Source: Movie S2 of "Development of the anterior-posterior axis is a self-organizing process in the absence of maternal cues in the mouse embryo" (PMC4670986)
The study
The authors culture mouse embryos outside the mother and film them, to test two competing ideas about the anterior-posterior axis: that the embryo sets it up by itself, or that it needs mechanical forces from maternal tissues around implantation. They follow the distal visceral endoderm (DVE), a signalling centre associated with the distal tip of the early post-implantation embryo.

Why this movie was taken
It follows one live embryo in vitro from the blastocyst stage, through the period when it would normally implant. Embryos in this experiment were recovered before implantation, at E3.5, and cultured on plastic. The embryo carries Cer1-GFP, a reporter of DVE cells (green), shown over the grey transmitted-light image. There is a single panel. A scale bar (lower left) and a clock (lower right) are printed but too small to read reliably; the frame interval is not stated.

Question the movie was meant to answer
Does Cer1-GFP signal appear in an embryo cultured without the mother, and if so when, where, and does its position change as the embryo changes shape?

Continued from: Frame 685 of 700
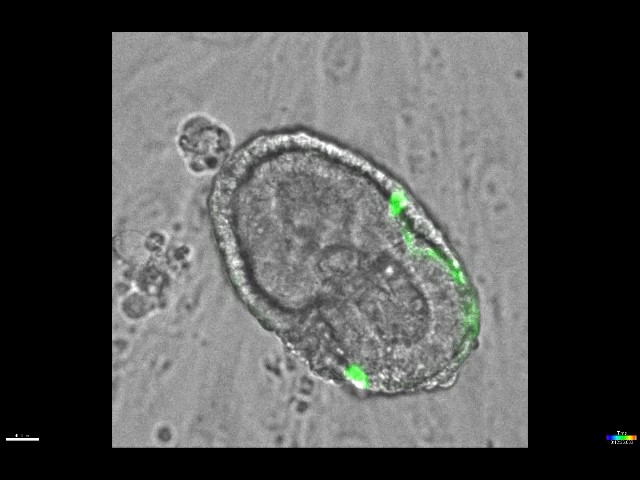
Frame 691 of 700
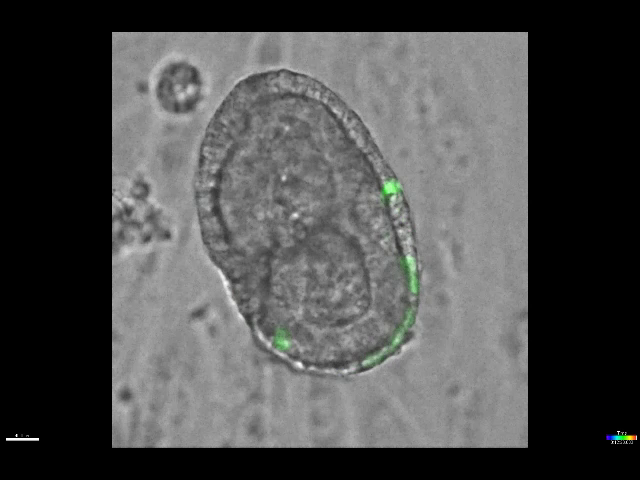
The embryo comes into a different side view, showing its visceral endoderm in two regional forms. Tall, upright cells cover the proximal, presumed extraembryonic half, while a much thinner layer covers the epiblast half, as in normal egg cylinders, where they are cuboidal proximally and squamous distally [PMC4216468]. The main Cer1 arc lies largely in this thin layer, now reading as a narrow strip running from the flank toward the distal tip, so these cells are probably flattened.

Reporter in view falls by about half in this one step, while the whole field shifts and contrast changes, so a reset of the recording explains the dimming better than Cer1 shutdown. The strand joining the wedge to the arc fades to faint specks, and the inward dip beneath it smooths out. A lost optical plane is again likelier than a retracted process, so calling the domain one band was too firm. The wedge stays in the outer epithelium, giving no sign of migration. The far-side patch now appears just inside the thin layer, probably a cell out of focus, although a deeper position is possible.

The granular core in the distal half gains a broader, nearly complete outline within a paler layer. This strengthens the reading of epiblast epithelium around a core, probably an early or debris-filled cavity, though open fluid is still not clear.

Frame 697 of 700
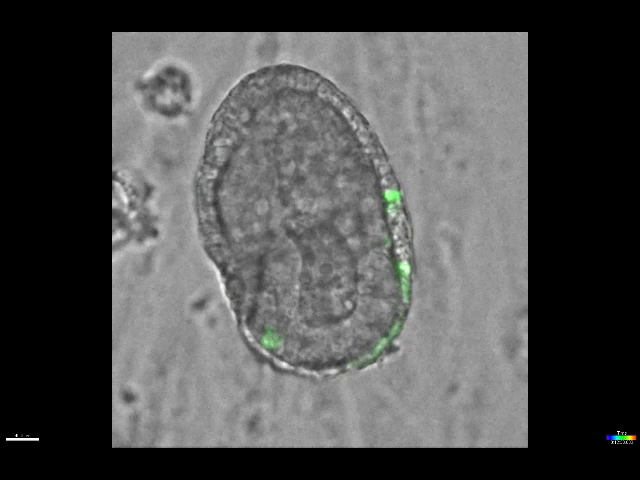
The Cer1-expressing cells finish the movie still arranged on one side of the visceral endoderm, with no sign of further migration. The proximal wedge and the arc's bright part shift slightly with the turning body, but their spacing hardly changes. The arc now separates into a short bright segment and a thin strip toward the tip, probably distinct flattened cells or a tilted view of one row. A weak spot returns beneath the epithelium between wedge and arc, so a deeper positive process or cell may persist there.

The distal core's broad outline narrows to a U-shaped contour, closed toward the tip and flanked by a thicker layer with faint upright cell borders. This fits columnar epiblast around a narrow cavity, but the change is probably a new optical section, so I read too much into the broader outline. Open fluid remains unproven.

Pale vesicles stand out in the thicker visceral endoderm, most clearly in the stretch between wedge and arc near the compartment boundary. They fit the absorptive cells that normally cover the extraembryonic half, though vesicles alone do not show uptake.

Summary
Cer1-expressing visceral endoderm normally secretes inhibitors that restrict Nodal signalling and help mark the future anterior. This embryo, cultured without a uterus, formed a regional Cer1-GFP domain. Real time is unknown, so times are frame numbers; each recorded image fills six frames, and the whole field shifts at 217, 421, 529 and 691, where recording was probably interrupted or reset. The compact blastocyst (frame 1) attached, and its trophoblast had begun spreading by frame 91. Reporter appeared in one cell or a small cluster around frame 121, vanished from view in one image (193), returned beside the same region at 199, and formed an arc in the outer layer of a compact body by 271. It consolidated into a thick patch by 421, and the cells loosened by 451. From about 463, two inner compartments became visible, probably epiblast and extraembryonic ectoderm, with reporter capping the presumed epiblast's distal end (487). Reporter lay up one flank from 553, and the brightest cells were there by 613. The embryo's outline more than tripled in area between 271 and 697 and became an ellipsoid about one and a half times longer than wide, while the domain thinned and separated into groups. After 649, position shifts were mostly whole-embryo rotation.

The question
The movie answers this partly. Cer1-GFP clearly appears without the mother: from about frame 121, almost continuously, and strongly from about 301. It lies in the outer layer, probably visceral endoderm, in a distal-like position (421, 487). The domain later becomes one-sided (553, 613) as the embryo elongates, as proximal DVE movement would produce. Migration itself is not proven: no cell is tracked from tip to flank, the change follows a break in recording and a tilt, reporter in view halves as the flank band forms (535 to 553), and new expression could contribute. Maternal squeezing was therefore not needed for Cer1 expression or its asymmetry in this embryo. That contrasts with reports that most E5.0 embryos in wide chambers failed to induce Cer1 [PMC4216468]. Forces from plastic attachment or tissue growth remain possible, and GFP alone does not establish a functional anterior.

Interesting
First, the early Cer1-GFP cells (121 to 187) may be forerunners of the later domain, because signal is missing in only one recorded image before it reappears nearby. Other work proposes that Cer1-positive primitive endoderm gives rise to later asymmetric Cer1 cells [PMC4216468]. I am confident of the near-continuity but only moderately of the lineage link; photoconverting those cells and following them in 3D would test it.

Second, the visceral endoderm is thick proximally, with vesicles clearest near the compartment boundary, but thin around the presumed epiblast (691, 697), as in normal embryos [PMC4216468]. Regional differentiation may therefore proceed without the uterus, perhaps guided by the underlying tissues. I am moderately confident; staining for regional markers and apical proteins, with dye uptake, would test identity and absorption.

Third, the Cer1 domain splits into a proximal wedge, a flank arc and a far-side patch (661, 697), with a possible deeper process between wedge and arc. The distance between wedge and arc grew by about 30% from 613 to 649 while the embryo lengthened by about 8%, so stretching alone does not explain it. Cells may rearrange individually, or different cells may come into focus. I am confident of the groups, unsure of the cause. Membrane and nuclear labels with light-sheet tracking would separate movement, new expression and tilt.

